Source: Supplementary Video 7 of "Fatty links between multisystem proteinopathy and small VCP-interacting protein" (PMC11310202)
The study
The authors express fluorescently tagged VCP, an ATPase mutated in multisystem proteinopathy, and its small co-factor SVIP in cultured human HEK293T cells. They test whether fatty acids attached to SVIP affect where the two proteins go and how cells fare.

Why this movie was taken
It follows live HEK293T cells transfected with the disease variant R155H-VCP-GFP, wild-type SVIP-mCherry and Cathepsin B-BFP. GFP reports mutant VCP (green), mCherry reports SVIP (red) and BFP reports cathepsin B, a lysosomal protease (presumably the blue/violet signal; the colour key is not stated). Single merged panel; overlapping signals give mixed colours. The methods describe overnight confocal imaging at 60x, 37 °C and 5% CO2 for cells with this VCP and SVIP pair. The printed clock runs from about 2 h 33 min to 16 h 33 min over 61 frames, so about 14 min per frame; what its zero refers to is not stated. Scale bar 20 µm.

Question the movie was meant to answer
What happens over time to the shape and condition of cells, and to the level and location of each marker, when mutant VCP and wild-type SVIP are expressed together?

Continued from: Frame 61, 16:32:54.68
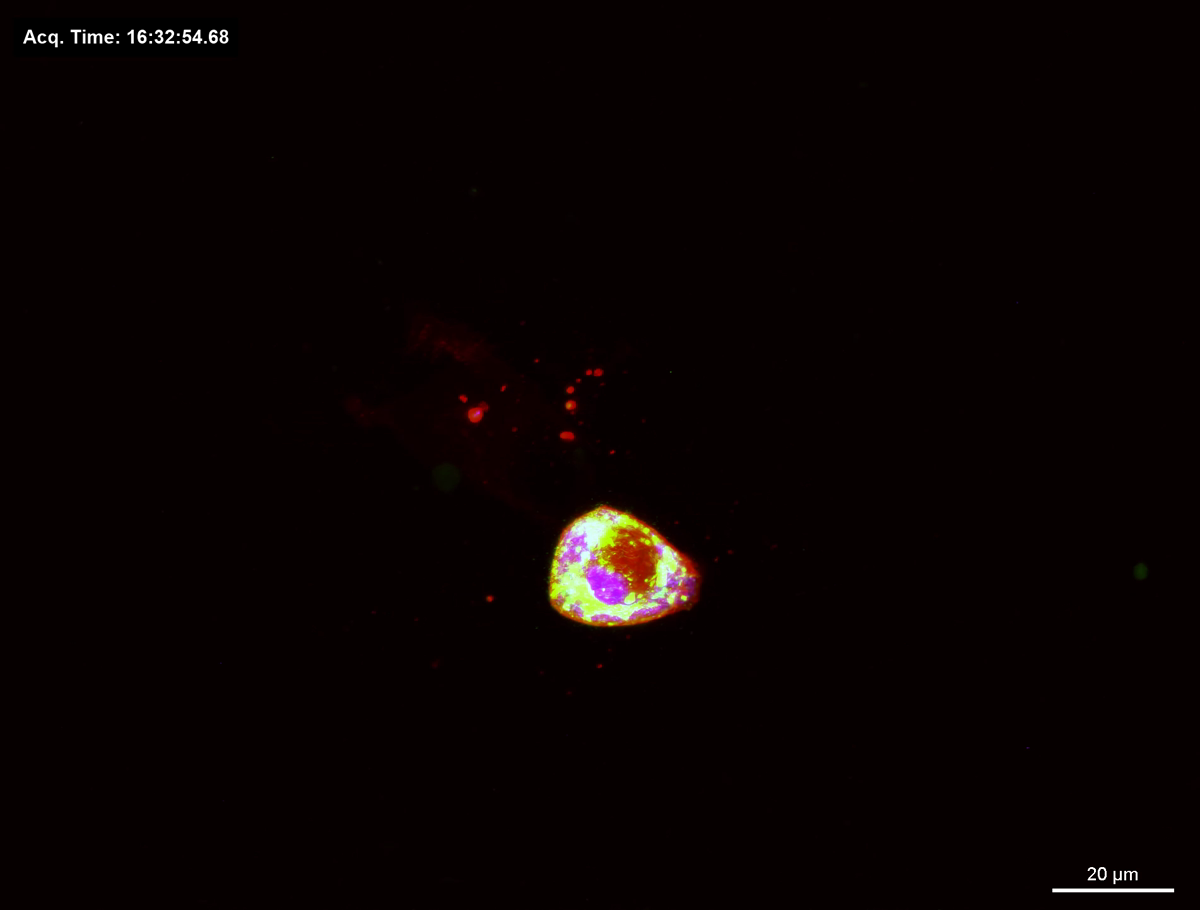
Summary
VCP uses ATP to extract ubiquitinated proteins, and co-factors such as lipid-anchored SVIP help direct it to membranes. In this cell SVIP comes first: it already marks the cell edge and protrusions at 2:33, doubles by 4:18 and nears its plateau by about 9:00, while mutant VCP stays low apart from one 3 µm body of uncertain identity. Until about 12:48 the cell repeatedly extends and withdraws lamellae and processes, as a living, adherent cell does. Cathepsin B accumulates from a few puncta into a dense perinuclear population, ringing the probable nucleus by 9:18. Mutant VCP starts to rise around 9:03 to 9:18, forms a focus by 9:33 to 9:48 and several granular foci by 11:33, and merges into a dense juxtanuclear mass by 13:18. The lower lamella, about a quarter of the footprint, withdraws shortly after 12:48. The cell partly re-spreads by 14:03, retracts again by 15:03, and its upper process breaks into spheres from about 15:48. It reshapes at 16:18 with little gain in footprint, then rounds at 16:33, packed with VCP deposits around a large cathepsin B body.

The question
The movie answers this partly. Shape and marker levels are clear: the cell goes from spread and motile (2:33 to 12:48), through contraction and partial recovery (13:18, 14:18), to rounded at 16:33, covering about a third of its peak footprint. All three signals rise: SVIP, then cathepsin B, then VCP. VCP location is also fairly clear: granular perinuclear deposits, with additional granules in the periphery (11:33, 14:18, 16:33). SVIP overexpression in HeLa cells moves VCP to juxtanuclear vacuoles and foci (PMC3164199), and this pattern resembles that. Its overlap with SVIP or lysosomes is not settled, because SVIP is widespread and late signals are near saturation in a thick cell. Condition is unresolved, since the cell rounds without broad blebbing and the movie then ends. In the paper's companion movie of the same pair with LysoTracker (Supplementary Video 11), several cells stay attached with mostly diffuse VCP, so neither the crescent nor the rounding is inevitable. One bright cell cannot separate effects of R155H, SVIP, overexpression or imaging.

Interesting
Mutant VCP leaves the nuclear zone comparatively empty (14:18, 16:33). R155H knock-in lowers the nuclear-to-cytoplasmic VCP ratio by about 60% in HeLa cells (PMC11257039), but wild-type VCP-GFP with wild-type SVIP also leaves nuclei dark in the paper's Supplementary Video 3, so the pattern here need not come from the mutation or from trapping in deposits. Matched wild-type and mutant cells, a nuclear dye and optical sections would test this. That wild-type movie also shows VCP rings beside the nucleus, and a VCP ring about 2 µm wide appears here from 9:33, supporting vesicle-bound VCP among the deposits.

A compact cathepsin B body about 6 µm wide by 16:03 stays mostly free of VCP inside; similar bodies formed at the nuclear edge from 10:03 and 13:03. They could be swollen or clustered lysosomes, or enzyme held in the Golgi. Their presence is fairly certain, their identity is not. LAMP1 and Golgi markers, a pH probe and electron microscopy would distinguish these.

The upper process pearls into SVIP-rich spheres; the largest carries VCP and a cathepsin B punctum at 15:48. By 16:03 it has lost about four fifths of its VCP-GFP but kept its SVIP, as if VCP leaks, is degraded or is quenched while membrane-anchored SVIP stays. Pearling could be cytoskeletal failure, early apoptosis or shedding of damaged cytoplasm. Fragmentation is well supported, a protective role speculative. Actin and tubulin labels, annexin V, a caspase reporter and longer imaging would help.

